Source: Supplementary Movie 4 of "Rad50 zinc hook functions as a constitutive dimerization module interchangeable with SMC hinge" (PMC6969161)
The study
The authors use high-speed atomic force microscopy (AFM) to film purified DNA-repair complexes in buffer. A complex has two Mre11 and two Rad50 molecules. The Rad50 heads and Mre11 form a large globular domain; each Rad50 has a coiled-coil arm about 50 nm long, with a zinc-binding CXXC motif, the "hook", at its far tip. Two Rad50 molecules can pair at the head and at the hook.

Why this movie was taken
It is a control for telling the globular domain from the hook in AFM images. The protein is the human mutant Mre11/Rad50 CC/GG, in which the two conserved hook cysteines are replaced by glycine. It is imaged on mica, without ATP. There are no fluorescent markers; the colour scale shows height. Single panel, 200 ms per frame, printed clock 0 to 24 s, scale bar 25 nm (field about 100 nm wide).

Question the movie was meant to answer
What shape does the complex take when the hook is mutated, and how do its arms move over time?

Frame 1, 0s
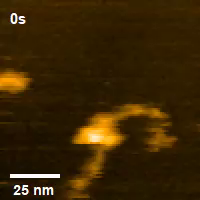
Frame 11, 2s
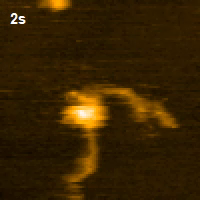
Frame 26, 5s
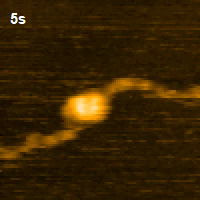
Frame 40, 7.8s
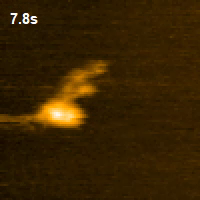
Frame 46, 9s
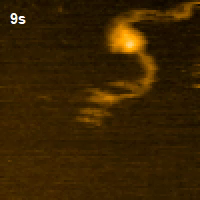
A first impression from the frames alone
Rad50 arms tend to curve with the same in-plane handedness, giving a pinwheel rather than ring-compatible shape. Followed outward from the heads, most smooth inner arms turn clockwise. In the first complex both opposite arms do so at 0 to 2.6 s. In the second complex the upper arm and the oppositely directed lower arm do so at 9 to 13 s. The lower complex's outward arm (18.4 to 21.8 s) and the neighbour's crescent (18.4 and 22.6 to 23 s) also turn this way. A uniform tip drag or scan skew should bend opposite arms toward one laboratory direction, not with one rotational sense. Inference: a two-fold symmetric head dimer lying on a preferred face, with intrinsically curved coiled coils, would give this S or pinwheel form. Two arms closing into a simple planar ring must turn in opposite senses, so the hook bond may have to work against, or flip, one arm's preferred curvature. Exceptions exist: the left arm of the first complex at 6 s, and the outer half of the second complex's lower arm at 14.2 and 16 to 16.4 s. Molecules are few and successive frames are not independent.

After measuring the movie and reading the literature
Rad50 arms mostly bend clockwise on mica
In one high-speed AFM movie of a hook-mutant human Mre11/Rad50, 6 of 8 arms in 5 molecules curve clearly clockwise near the heads and none clearly the other way; three wild-type molecules lean the same way, but why is untested.

What would decide the cause cannot be tested here: no movie reverses the scan direction, the other surface is imaged too coarsely, and molecules are few. What follows is a measured bias with an inferred cause.

The hook mutant of human Mre11/Rad50 lies on mica as a bright head with two loose arms. The first reader saw that the arms, followed outward from the head, tend to bend clockwise. In the pixels, 6 of 8 arms in 5 molecules are clearly clockwise over their first 20 nm (medians +27 to +38 degrees), one is weakly so (+7) and one is neutral (+4). Mirroring the frames reversed the result, so the tracing is not handed. All 5 molecules are net clockwise, which by itself is only about 0.06. One arm changes sign when tracing starts at 7 nm, inside the head blob; at 9 and 12 nm it stays clockwise.

Three wild-type molecules lean the same way: Movie 5's lower arm in 173 of 196 traces, Movie 6 in 54 of 56, mostly along the fused pair, and Movie 1 in 53 of 76. Against this, Movie 5's upper arm shows no preference (28 clockwise, 28 anticlockwise of 78). Movie 2 gives 25 clockwise, 8 anticlockwise and 12 flat tracks, poorly resolved. Molecule 17 of Fig. 2a has arms of opposite sense.

In the mutant, arms pointing in opposite directions share one rotational sense, which drag, drift or skew would not readily give. The best reading is a built-in curve in each arm and a preferred side down. Separated wild-type heads that look the same (Fig. 1c, by eye) favour the arm over the two-fold head pair. Neither is proven, and absolute handedness depends on the display.

The reader's further step, that ring closure must oppose this curve, does not hold generally: in Movies 6 and 1 hook-closed molecules can be crescents whose arms run side by side in the same sense. Only the open circle needs an arm to turn the other way.

The authors already drew that arm as turned over and twisted (Fig. 2c), inferred turn-over from the curve in some head-open molecules, and drew the mutant as an S (Fig. 1f). In what I read they do not say that one handedness prevails, and their persistence length is unsigned. I found no other report in title-and-abstract searches, and older air-AFM papers were not opened. What is left as new is the signed count: a modest case of a familiar kind, curved molecules adsorbing with a preferred face.

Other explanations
1. Two-fold head dimer on one face sets the exit angles and the pinwheel, about 20%. For: opposite mutant arms form an S. Against: for most arms the bend persists outside 12 nm; separated wild-type heads look the same (by eye). Could add to the arm effect.

2. Chance with few molecules, pinning and head-edge geometry, about 17%. For: 5 molecules give only about 0.06; one arm's sign depends on the disc radius; three arms in total (two mutant, one Movie 5) show weak or no preference. Against: 8 of 8 molecules traced in Movies 4, 5, 6 and 1 are net clockwise (about 0.008 two-sided, my arithmetic), though the authors chose the wild-type ones for display.

3. Scan skew, drift or tip drag, about 8%. For: scan direction was never reversed here and I do not know it. Against: arms pointing in different directions bend in one rotational sense; an affine distortion cannot bend a straight arm; uniform drag would give opposite arms opposite senses.

4. Handed tracer bias: excluded by the mirror test, except that starts inside the head blob are unreliable.

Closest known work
Nearest, opened: PMC6969161 (source). Same molecules; it draws the S shape and infers from the curve that one arm is turned over in some molecules. What is left as new: the signed count (6 of 8 mutant arms, 5 of 5 molecules) and the statement that one handedness prevails.

Opened by keyword: PMC12446458 (human MRN cryo-EM, 2025). Coiled coils close as a clamp or open wider; the passages returned do not describe in-plane handedness on a surface.

Not opened, opening of abstract only: PMC13463538 (collagen on mica, non-uniform two-dimensional curvature; same kind of effect, different protein) and PMC4785793 (condensin Smc2-Smc4 by HS-AFM, very flexible arms). Earlier air-AFM papers on Rad50 arms were not opened, so prior report there cannot be excluded.

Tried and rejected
A 7 nm head disc was rejected because paths begin inside the head blob, though it gave results against the reading for one arm. Movie 2 was traced at 1.3 nm/px, where many traces follow head edges or merged molecules; weak support only. Tracer bias was rejected by the mirror test. The idea that the hook must always fight the curvature was rejected by eye from Movies 6 and 1. Searches for earlier reports of arm handedness found none, within titles and abstracts only. Not possible here: reversed scan, second surface, blind count.

